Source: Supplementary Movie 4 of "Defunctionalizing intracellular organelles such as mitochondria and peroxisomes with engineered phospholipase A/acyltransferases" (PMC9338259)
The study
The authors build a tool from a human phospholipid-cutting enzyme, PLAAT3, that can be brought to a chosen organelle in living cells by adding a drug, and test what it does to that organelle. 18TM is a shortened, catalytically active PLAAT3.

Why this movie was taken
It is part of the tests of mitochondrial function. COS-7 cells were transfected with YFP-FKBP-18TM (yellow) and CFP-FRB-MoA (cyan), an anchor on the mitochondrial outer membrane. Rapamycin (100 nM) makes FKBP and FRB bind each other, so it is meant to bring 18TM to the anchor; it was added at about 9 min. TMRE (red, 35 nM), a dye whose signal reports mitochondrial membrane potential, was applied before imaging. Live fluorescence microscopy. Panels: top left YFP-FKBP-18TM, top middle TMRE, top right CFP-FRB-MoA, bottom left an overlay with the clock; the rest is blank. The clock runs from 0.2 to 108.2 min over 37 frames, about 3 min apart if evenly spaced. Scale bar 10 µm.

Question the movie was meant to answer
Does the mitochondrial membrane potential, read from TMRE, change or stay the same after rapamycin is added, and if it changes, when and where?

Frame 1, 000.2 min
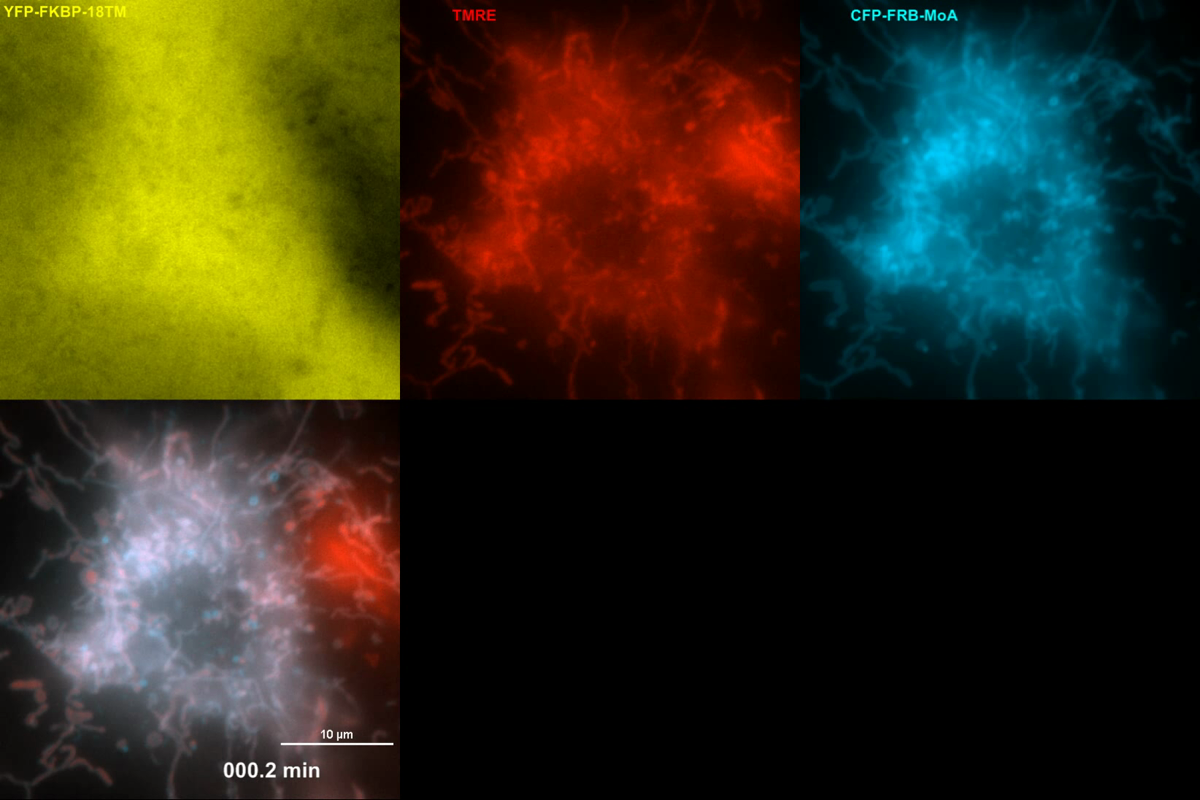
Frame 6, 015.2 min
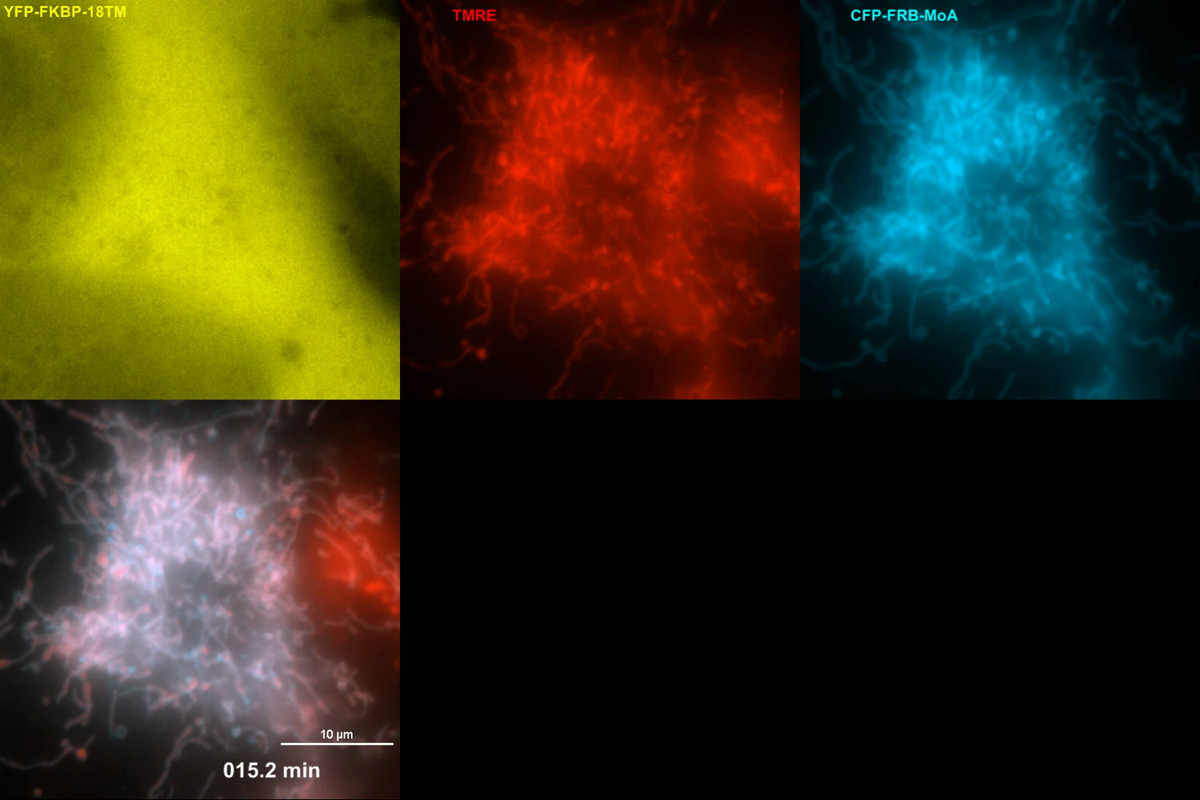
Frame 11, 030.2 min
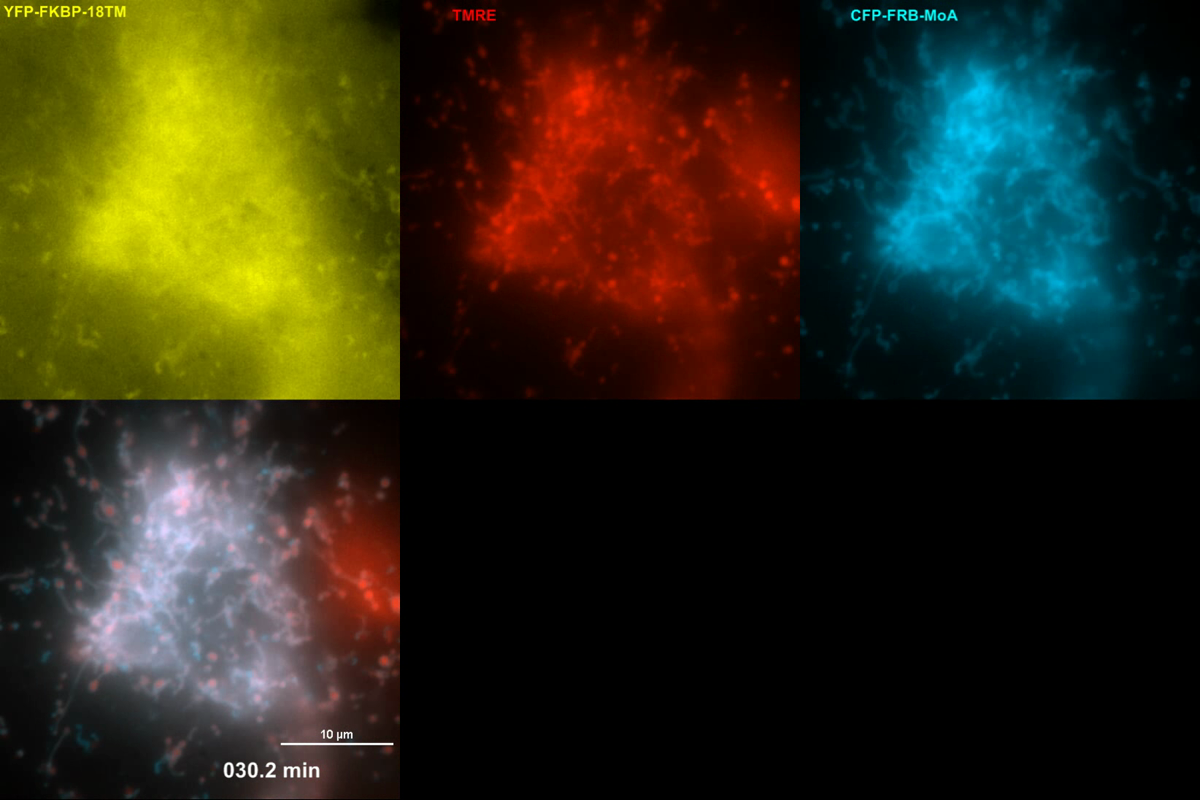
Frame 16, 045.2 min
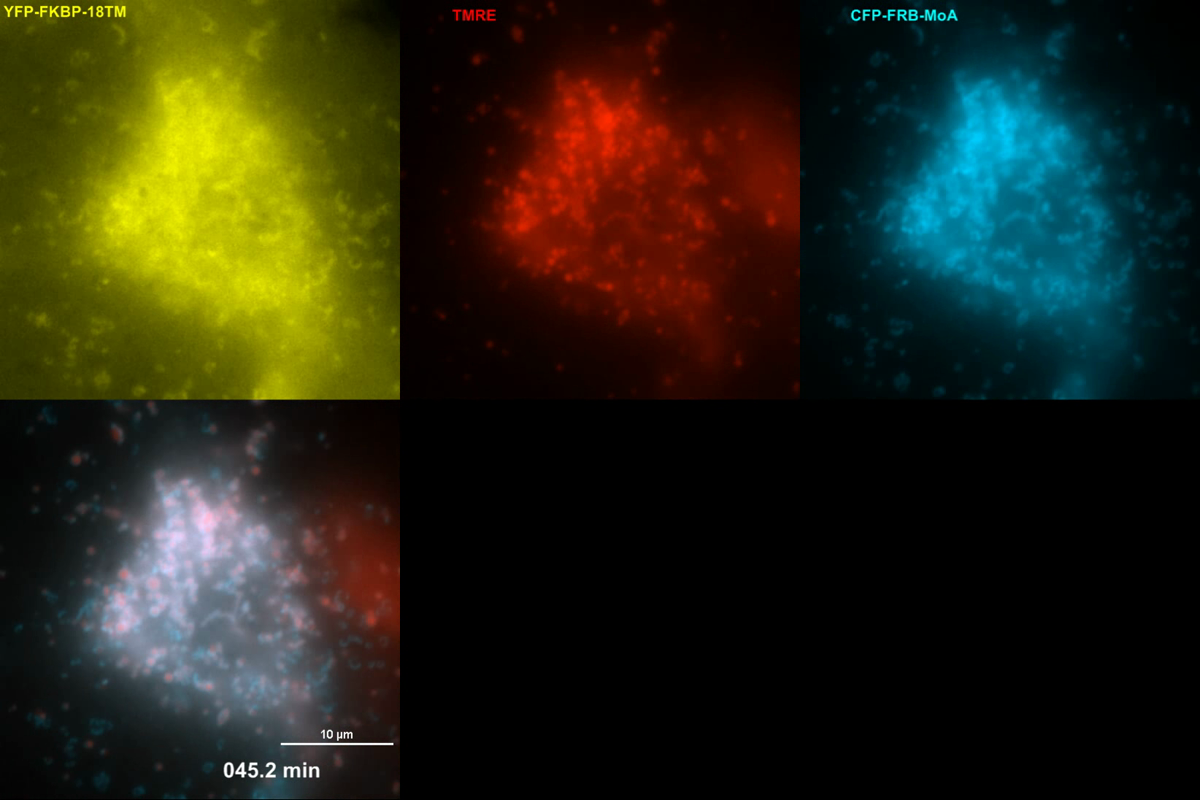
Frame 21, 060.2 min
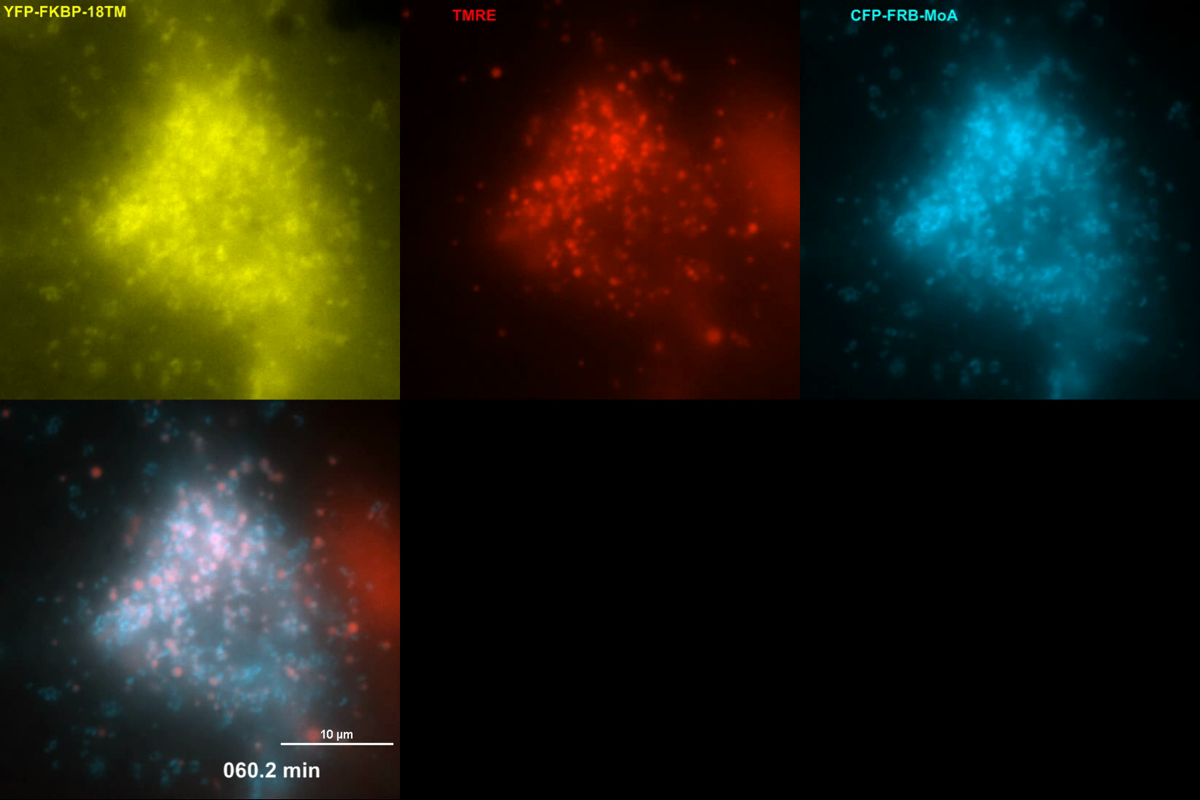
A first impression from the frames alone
The energised matrix divides into beads inside an outer membrane that still looks continuous. TMRE gathers into swellings and separate beads along tubules whose CFP-FRB-MoA signal is still thread-like. The anchor breaks into pieces minutes later, and the order repeats around the nucleus. The beads still hold dye, so voltage loss does not cause this first step. A lipase placed on the outer face was expected to reshape the outer membrane first. Inference: altered outer-membrane lipids or lysolipids may drive pearling or constriction of the inner compartment. The matrix could also divide by a normal inner-membrane constriction that precedes Drp1 scission. The dye and the anchor differ in contrast and blur, so part of the lag could be optical.

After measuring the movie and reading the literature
Mitochondria pearl before tearing; matrix-first look probably geometry
In one cell, after the lipid-cutting enzyme was recruited, mitochondrial tubes turned into charged beads joined by thin necks, and the dye inside seemed to break up before the surface label probably because a thin neck holds little volume but still has plenty of surface.

First, the limits. This is one cell. No inner-membrane marker was imaged, necks are below resolution, and no lipase-dead TMRE movie is available. The cause of the lag is therefore inferred.

What is seen. Before rapamycin could act, TMRE and the outer-membrane anchor trace the same peripheral tubules. From about frame 7 TMRE gathers into bright beads while the anchor still runs between them. Strong beads are 118 of 493 TMRE maxima in frames 7-12, against 39 of 430 in frames 1-4. TMRE pieces shorten before anchor pieces: long pieces make up 0.73 of TMRE but 0.88 of anchor length at frame 9. By frames 12-15 the anchor is already broken and many pieces have no TMRE. The perinuclear wave was not tested.

What it means. The reader took this as the matrix dividing inside an outer membrane not yet reshaped. But the anchor is itself brighter at 101 of 118 strong beads (median 1.35), and rings are visible. TMRE fills a volume; the anchor coats a surface. An uncut pearled tube gives contrasts of 3.17 and 1.34; the movie gives 2.9 and 1.35. Uncut tubes with 60 nm necks also look fragmented in the dye and whole in the anchor. Against this, the necks that fit the contrast (150 nm) give no fragment lag, so a mixture of neck widths is needed; 4 of 118 beads combine strong dye with a flat anchor, and two of ten traces exceed the simple slope.

Other movies. Movie 3 shows the outer membrane pearling on thin tethers before separating. Movie 5 shows matrix-protein beads and anchor rings in the same frames, but its measurements are weak and partly contrary. Lipase-dead Movie 6 does not fragment, yet has matrix foci on anchor threads.

Part of the interpretation holds: beads are bright when they form, so loss of potential is unlikely to be the first step. That altered lipids cause the pearling is untested here, although the authors' lipase-dead controls support it. Drp1 is not required (Supplementary Fig. 11).

Print. The authors describe blebbing, pearling-like deformation and tearing, and draw beads joined by necks. Inner-compartment constriction ahead of the outer membrane is known in neurons (PMC5472732). Outer-membrane lipid hydrolysis with matrix swelling and kept potential was reported in 2025 (PMC11920102).

Verdict: a real intermediate that the paper reports. Matrix-first is about 8% likely and needs an inner-membrane marker at seconds resolution.

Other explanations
1. Real inner-compartment constriction or division first (CoMIC-like), inside an uncut outer membrane. FOR: near-loss of TMRE in some necks; 4 of 118 beads with strong dye and flat anchor; the fragment lag needs narrow necks. AGAINST: anchor swells at 101 of 118 beads; no lag seen in Movie 5; geometry is enough. Inner membrane not imaged. About 10%.
2. Patchy loss of potential along a continuous matrix. FOR: anchor-positive, TMRE-poor pieces from about frame 10, common by frames 13-15. AGAINST as first step: beads are bright when they form (bottom tubule 328 at frame 7, 404 at frame 8), though display scaling is unknown. About 8% as the main cause; likely contributor after frame 12.
3. Drp1-dependent fission. AGAINST: Supplementary Fig. 11b shows a tubule becoming a row of beads in Drp1 knockout MEFs between +7 and +11 min. About 1%.
4. Phototoxic or dye-induced pearling. AGAINST: lipase-dead Movie 6 does not fragment; the lipase-dead TMRE trace stays up (Fig. 3b). Bead shape with TMRE in lipase-dead cells is untested. About 1%.

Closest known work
Nearest: PMC9338259 (source, opened): same pearling-before-tearing sequence in the outer-membrane anchor. Left as new: only the side-by-side of TMRE and anchor, which geometry probably explains.
PMC11920102 (opened, passages): rapamycin-recruited PI-PLC on the outer membrane fragments mitochondria within minutes with matrix swelling and no acute potential loss; in Drp1 knockout cells, extended outer-membrane constrictions with swollen matrix and a connected network. Differs in enzyme, lipid product and Drp1-dependent scission.
PMC5472732 (opened, passages): CoMIC, inner-compartment constriction in neurons with a subset of Tom20-labelled outer membrane unchanged, before division. Nearest to the claimed order; differs in trigger and cell type.
PMC13627768 (opened, passages; review): a matrix or outer contour alone does not prove continuity of either membrane.
PMC11853634 (abstract only): phototoxic pearl-necklace mitochondria when fission is restricted.

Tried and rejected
Skeleton-wide log slope (0.9-1.3 up to frame 9, no clear trend) was uninformative: most pieces are not pearled. Fragment metric in Movie 5 missed the visible beading, so its null is weak. Movie 5 strong foci rose only from 5% (3 of 65) to 14% (9 of 66), and those at the end had no anchor swelling by this measure (9 of 9 below 1.25), which goes against my reading; the crowded cluster makes the thread flank unreliable. Lipase-dead Movie 6 shows 12-17% early, so strong matrix foci alone are not specific. The first geometric model (60-100 nm necks) overpredicted typical TMRE contrast (5-17 vs 2.9); wider necks fit it but give no fragment lag. The right-hand red area could not serve as an untransfected control: pieces beading there carry YFP and CFP. Two searches found no phospholipase A case of inner constriction.

